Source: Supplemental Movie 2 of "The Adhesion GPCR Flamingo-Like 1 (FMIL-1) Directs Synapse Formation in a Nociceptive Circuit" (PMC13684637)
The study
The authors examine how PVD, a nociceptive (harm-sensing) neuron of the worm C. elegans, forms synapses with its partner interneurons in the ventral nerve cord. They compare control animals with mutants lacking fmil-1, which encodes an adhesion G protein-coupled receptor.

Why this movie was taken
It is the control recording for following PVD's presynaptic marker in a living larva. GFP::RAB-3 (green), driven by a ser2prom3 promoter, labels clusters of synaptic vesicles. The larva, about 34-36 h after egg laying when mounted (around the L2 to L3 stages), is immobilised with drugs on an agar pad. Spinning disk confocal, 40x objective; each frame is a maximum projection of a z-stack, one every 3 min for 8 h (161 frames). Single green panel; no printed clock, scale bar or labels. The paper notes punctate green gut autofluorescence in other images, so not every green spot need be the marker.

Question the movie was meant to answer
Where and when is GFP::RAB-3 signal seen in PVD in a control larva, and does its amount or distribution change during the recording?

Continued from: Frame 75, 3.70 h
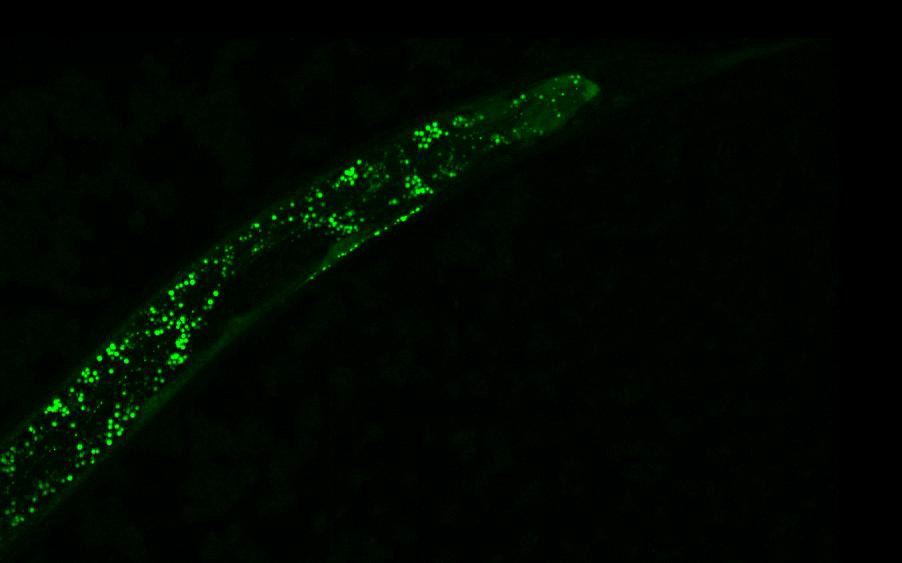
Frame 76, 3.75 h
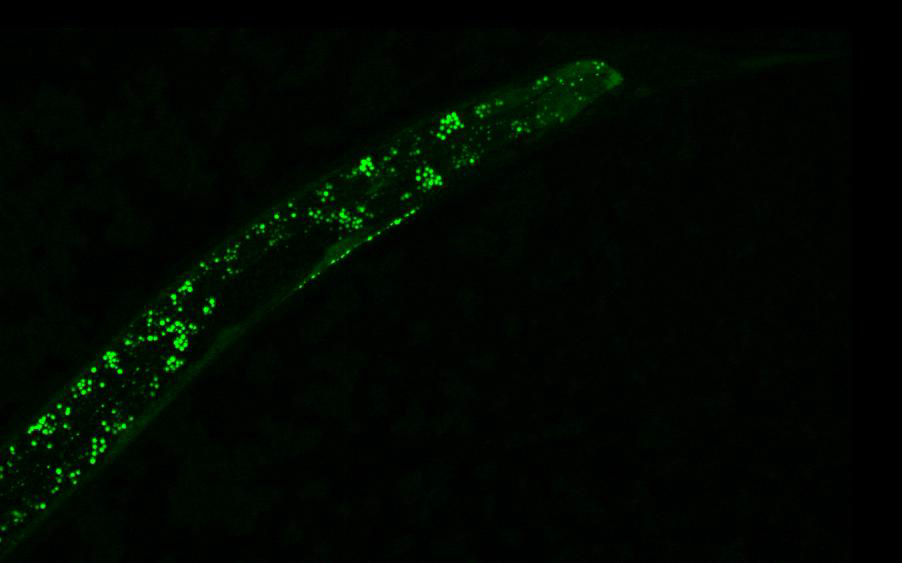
PVD's presynaptic row rides with the body wall while the larva lengthens quickly. The hindmost gut cells and anus move tailward, the anterior gut granules move headward, and the gap between the GFP::RAB-3 row and the anus widens. The body-wall muscles probably relaxed, undoing the shortening that began after 3.55 h. It could be a slow motor cycle such as defecation, but three-minute sampling cannot show it. The view was also repositioned, so relative movement is more reliable than absolute direction.

The beads keep their order, and the row spreads slightly, its forward end shifting headward along with the swelling beside the gonad. That small forward reach is therefore stretch of the existing axon, not growth or new synapses. The gut granules just inside slide the opposite way relative to the beads, the strongest sign yet that the beads are anchored outside the intestine. Bead brightness and number show no convincing change, as expected over three minutes of slow vesicle loading.

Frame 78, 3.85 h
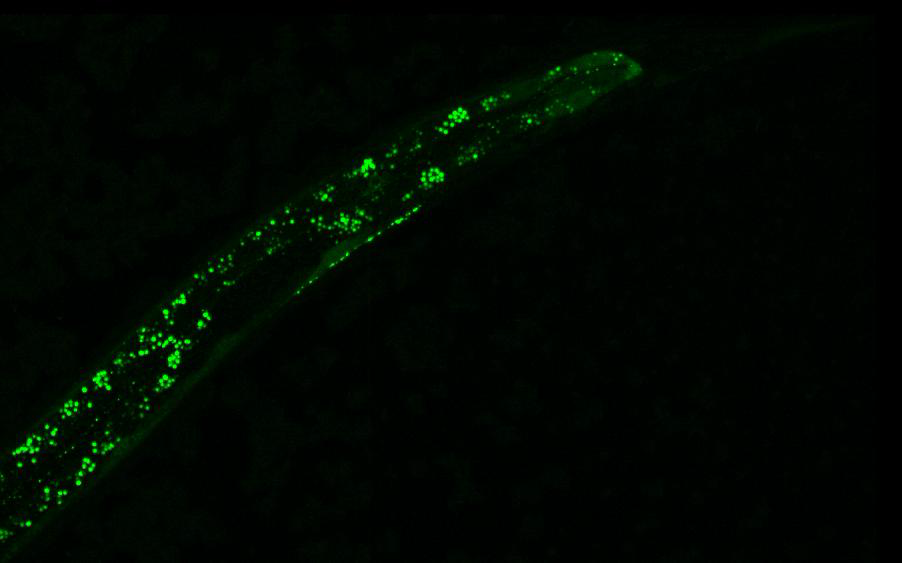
PVD's presynaptic row is being stretched further as the larva keeps lengthening, mostly by 3.80 h and more slowly after. The hindmost gut cells and anus move tailward while the anterior gut granules move headward. The GFP::RAB-3 row itself lengthens by roughly 5%, close to the stretch of the gut in front of it and behind it. Its beads keep their order and its forward end shifts slightly headward, with no convincing gain in number or brightness, so the axon is probably being pulled out with the body wall rather than adding synapses.

Continued relaxation of the lengthwise body-wall muscles would explain this, because the pressurised body should narrow as it extends. The hind gut does look slimmer, with a clearer dark lumen between its granules, though a slight roll could contribute. This time the granules beside the row move almost with it, so this interval adds little to the evidence that the beads lie outside the intestine.

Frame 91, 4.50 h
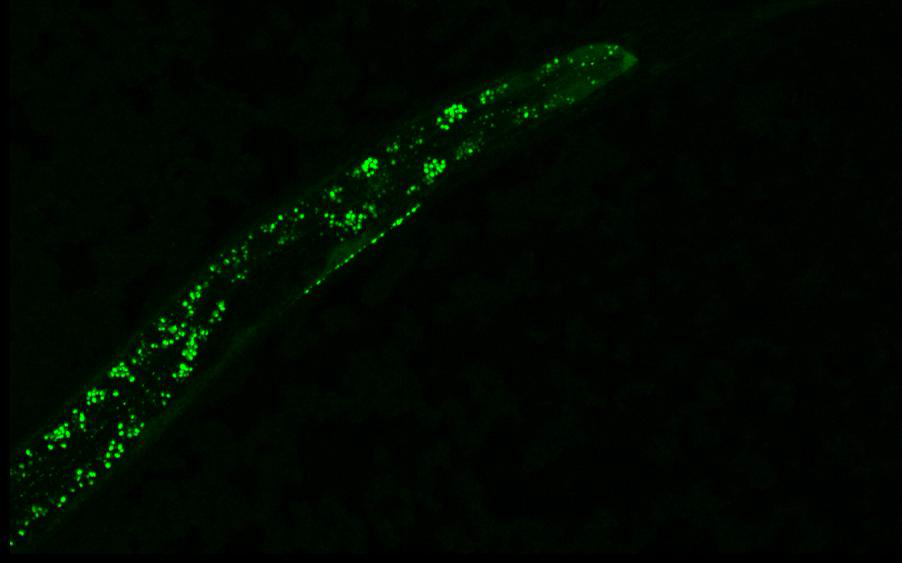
PVD's presynaptic row shortens with the body wall as the larva contracts, which supports my reading that its earlier lengthening was stretch rather than growth. The hind body first extends a little further, until about 4.0 h. The larva then shortens slowly, with the largest change from 4.40 to 4.50 h, when the anterior gut granules slide tailward and the hindmost gut cells pull headward. The GFP::RAB-3 row loses roughly 4% of its length, nearly what it had gained, with its beads still in order, so the axon probably compresses elastically rather than retracting. Residual body-wall muscle tone is the likely cause.

The row looks slightly more continuous, but closer bead spacing and the dimming swelling beside the gonad could account for this. Any vesicle loading is therefore modest, without a new stretch of synapses.

The dark lumen between the hindmost gut cells is clear around 4.05 h and indistinct by 4.50 h. It may have narrowed or emptied, though a slight roll would also hide it.

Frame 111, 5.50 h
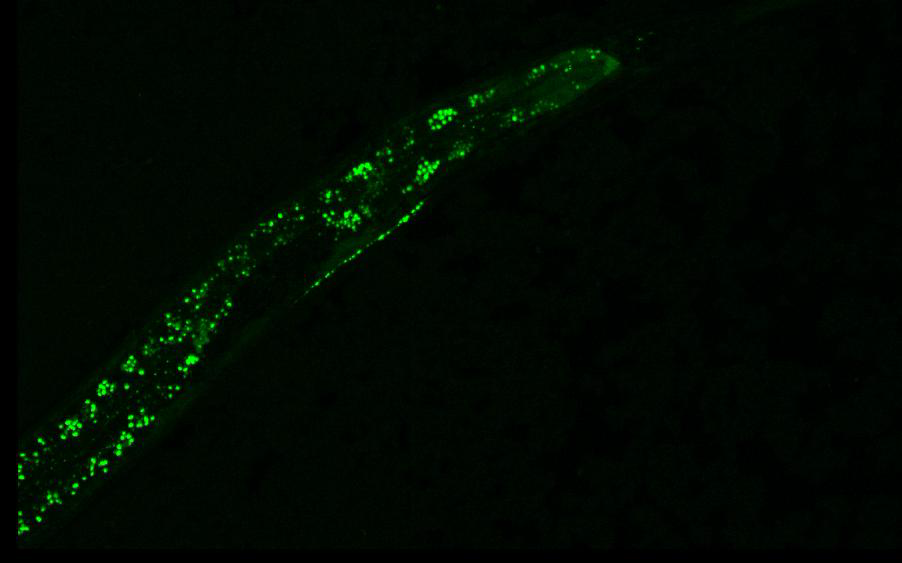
PVD is probably extending its visible presynaptic row slightly toward the head while filling existing sites. By about 5.15 h, and again at 5.50 h, one or two faint GFP::RAB-3 specks lie just ahead of the former end of the row, beyond the swelling beside the gonad. Stretch cannot easily explain them, because the larva is shorter than at 4.50 h and the older beads lie about 5% closer together. In the companion recording of PVD's membrane marker in the same larva, the axon tip reaches farther ahead of the front bead by about 4.85 h than it did at 3.75 h, then holds that lead. The specks therefore lie on axon already in place, probably as vesicles reach a recently extended tip, although weak sites crossing detection would look similar.

In the gut just ahead of the gonad, distinct granules give way gradually to a hazy patch beside a tighter clump. Perhaps granules there are dispersing or releasing their contents, or another gut layer has come into view.

Tiny specks appear behind the hindmost gut from about 4.85 h. They overlie the end of PVD's tailward dendrite, which the membrane recording shows in this region by about 4.50 h. They are thus probably GFP::RAB-3 in the dendrite, perhaps stray vesicle cargo, rather than synapses in the cord.

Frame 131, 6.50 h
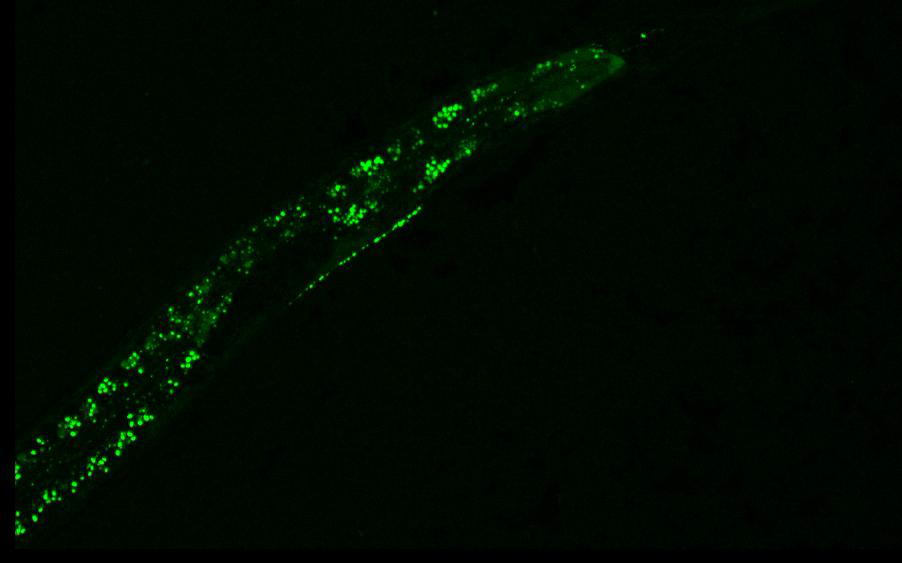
PVD probably continues loading vesicles onto release sites it already has. GFP::RAB-3 beads at the forward end, faint specks at 5.50 h, are now brighter and separable, so the row looks more even along its length. Their persistence for an hour supports reading them as real sites rather than detection flicker. The front advances very little beyond them, and in the companion membrane recording of the same larva the axon tip keeps a constant lead over the beads, so filling explains this better than continued axon growth.

The larva's hind gut slides slightly tailward, partly reversing the earlier shortening, while the beads barely move, again separating an anchored axon from a mobile intestine. The gut beside the row also sits slightly more dorsally, perhaps pushed by the growing gonad, although a slight roll would look the same.

Farther forward, more gut granules lose their sharp outlines amid haze, and the tight clump ahead of the gonad loosens. Granule remodelling remains possible, as does a changed gut layer. One speck behind the hindmost gut is now distinctly brighter. It sits on a swelling of PVD's tailward dendrite in the membrane recording, so vesicle cargo is probably collecting there.

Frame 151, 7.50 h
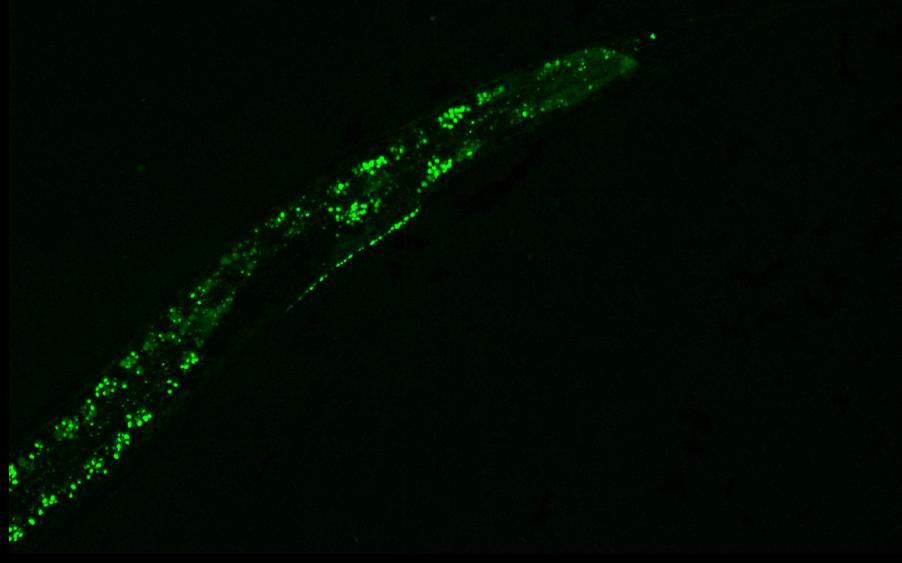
PVD appears to be maintaining its presynaptic row rather than enlarging it. The GFP::RAB-3 beads span almost the same stretch of the ventral cord as at 6.50 h, and neither end makes a convincing lasting advance. Their brightness changes little beyond flicker between neighbouring frames. The slow filling seen earlier may be levelling off as sites approach capacity, so that vesicle arrival matches loss. Bleaching, or poorer transport after hours under drugs without food, could also mask or slow further gain.

The larva changes length instead, and the row is compressed and released with it. The hindmost gut shifts tailward slightly until about 7.0 h, pulls back by 7.35 h, then extends clearly by 7.50 h, probably as body-wall muscle tone rises and relaxes. The bead row shortens by about 6% as the hind gut pulls back and regains about 2% by 7.50 h, with its beads in order, as expected of an axon attached to the body wall. The bright speck behind the gut moves with the tail. It stays on PVD's tailward dendrite in the companion membrane recording, so it is probably vesicle protein held there.

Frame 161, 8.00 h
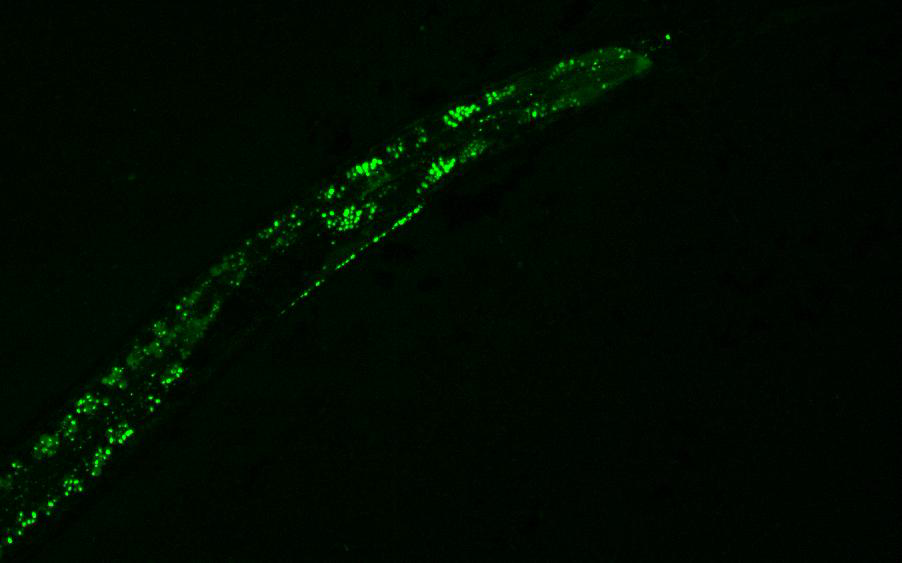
PVD ends the recording with its presynaptic row kept rather than enlarged, while the larva stretches it along with the body. The hindmost gut cells move tailward and the anterior gut granules headward, quickly at first and then more slowly, so the visible gut lengthens by about 6%. The stretch is uneven: the GFP::RAB-3 row lengthens by about 10 to 12%, as does the gut just beside it, with the beads in order and no convincing gain in number or brightness. The row's small forward shift is therefore probably axon stretch, not growth, as the lengthwise body-wall muscles relax and the body slims. The axon shares the body's strain but lies near the point about which the larva extends.

Overall, the row probably forms early, fills gradually over several hours, gains a little at its forward end around 2 h and again around 5 h, then levels off. Vesicle supply and loss may now balance, though bleaching or prolonged drug exposure could also limit the signal.

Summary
PVD builds its output by carrying synaptic vesicles from its soma into an axon in the ventral nerve cord and holding them at release sites, where GFP::RAB-3 appears as beads. No row is resolvable until about 0.5 h, when faint puncta emerge behind the swelling beside the gonad. They persist after refocusing at 0.70 h and form a regular string by 1.75 h. A new forward bead appears by about 2.0 h, and the forward beads brighten toward those behind by about 3.7 h, probably as weaker sites capture vesicles. Further faint forward beads appear by about 5.15 h and strengthen by 6.50 h, and the row then roughly levels off.

The larva also shortens and lengthens repeatedly, probably as body-wall muscle tone changes. The row stretches and shortens with the body by up to about 12% while the gut slides past it, as expected of an anchored axon. At 8.00 h the row is over 10% longer than at 3.85 h although the older beads are spaced almost exactly as they were then, so the gain comes from beads added in front, not from stretch.

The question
GFP::RAB-3 appears in PVD mainly as a single ventral row beside and behind the gonad. It is absent or undetectable at 0.00 and 0.25 h, faint by 0.60 to 0.80 h, clear at 3.85 h, and longer toward the head at 8.00 h. Weaker signal also rings PVD's soma, and from about 4.85 h specks lie on the end of its tailward dendrite. Amount and distribution therefore both change: existing sites fill, and the row later reaches farther forward.

The companion recording of PVD's membrane marker in the same larva supports these identities: the row lies on the axon, the midgut ring on the soma and the tail specks on the dendrite. Two processes descend to the cord in it, so the row could combine more than one axon. The start time stays uncertain because early glow and focus shifts could hide weak puncta, although the view at 0.05 h was about as sharp as at 0.70 h and showed none. The display is scaled to the brightest granules, so brightness can only be judged relative to the gut, and one larva cannot show variation.

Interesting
First, diffuse signal in the hindmost gut, tail and ventral swelling fades while the beads brighten. Off-target promoter activity may decline, or diffuse GFP may bleach without replacement. I am confident of the fading relative to the gut granules, not its cause. Varying the light dose, and imaging a promoter-only GFP strain, would separate these.

Second, forward beads brighten after those behind. The membrane-labelled axon tip lies ahead of the front bead from about 2.5 h, moves farther ahead between about 3.75 and 4.85 h, then holds its lead, so at the front axon precedes vesicles. Sites nearer the axon's entry to the cord may fill first. Confidence is moderate, because the thin tip may simply have become bright enough to see. An active-zone marker would show whether release sites also precede vesicles, and bleaching the row would measure resupply.

Third, gut granules go from scattered to tightly clustered by 3.85 h, and some forward ones look hazy by 8.00 h. Starvation or drugs may remodel lysosome-related organelles, though body roll could contribute. Confidence is low to moderate. A lysosomal membrane marker in fed, starved and drug-treated larvae would test this.

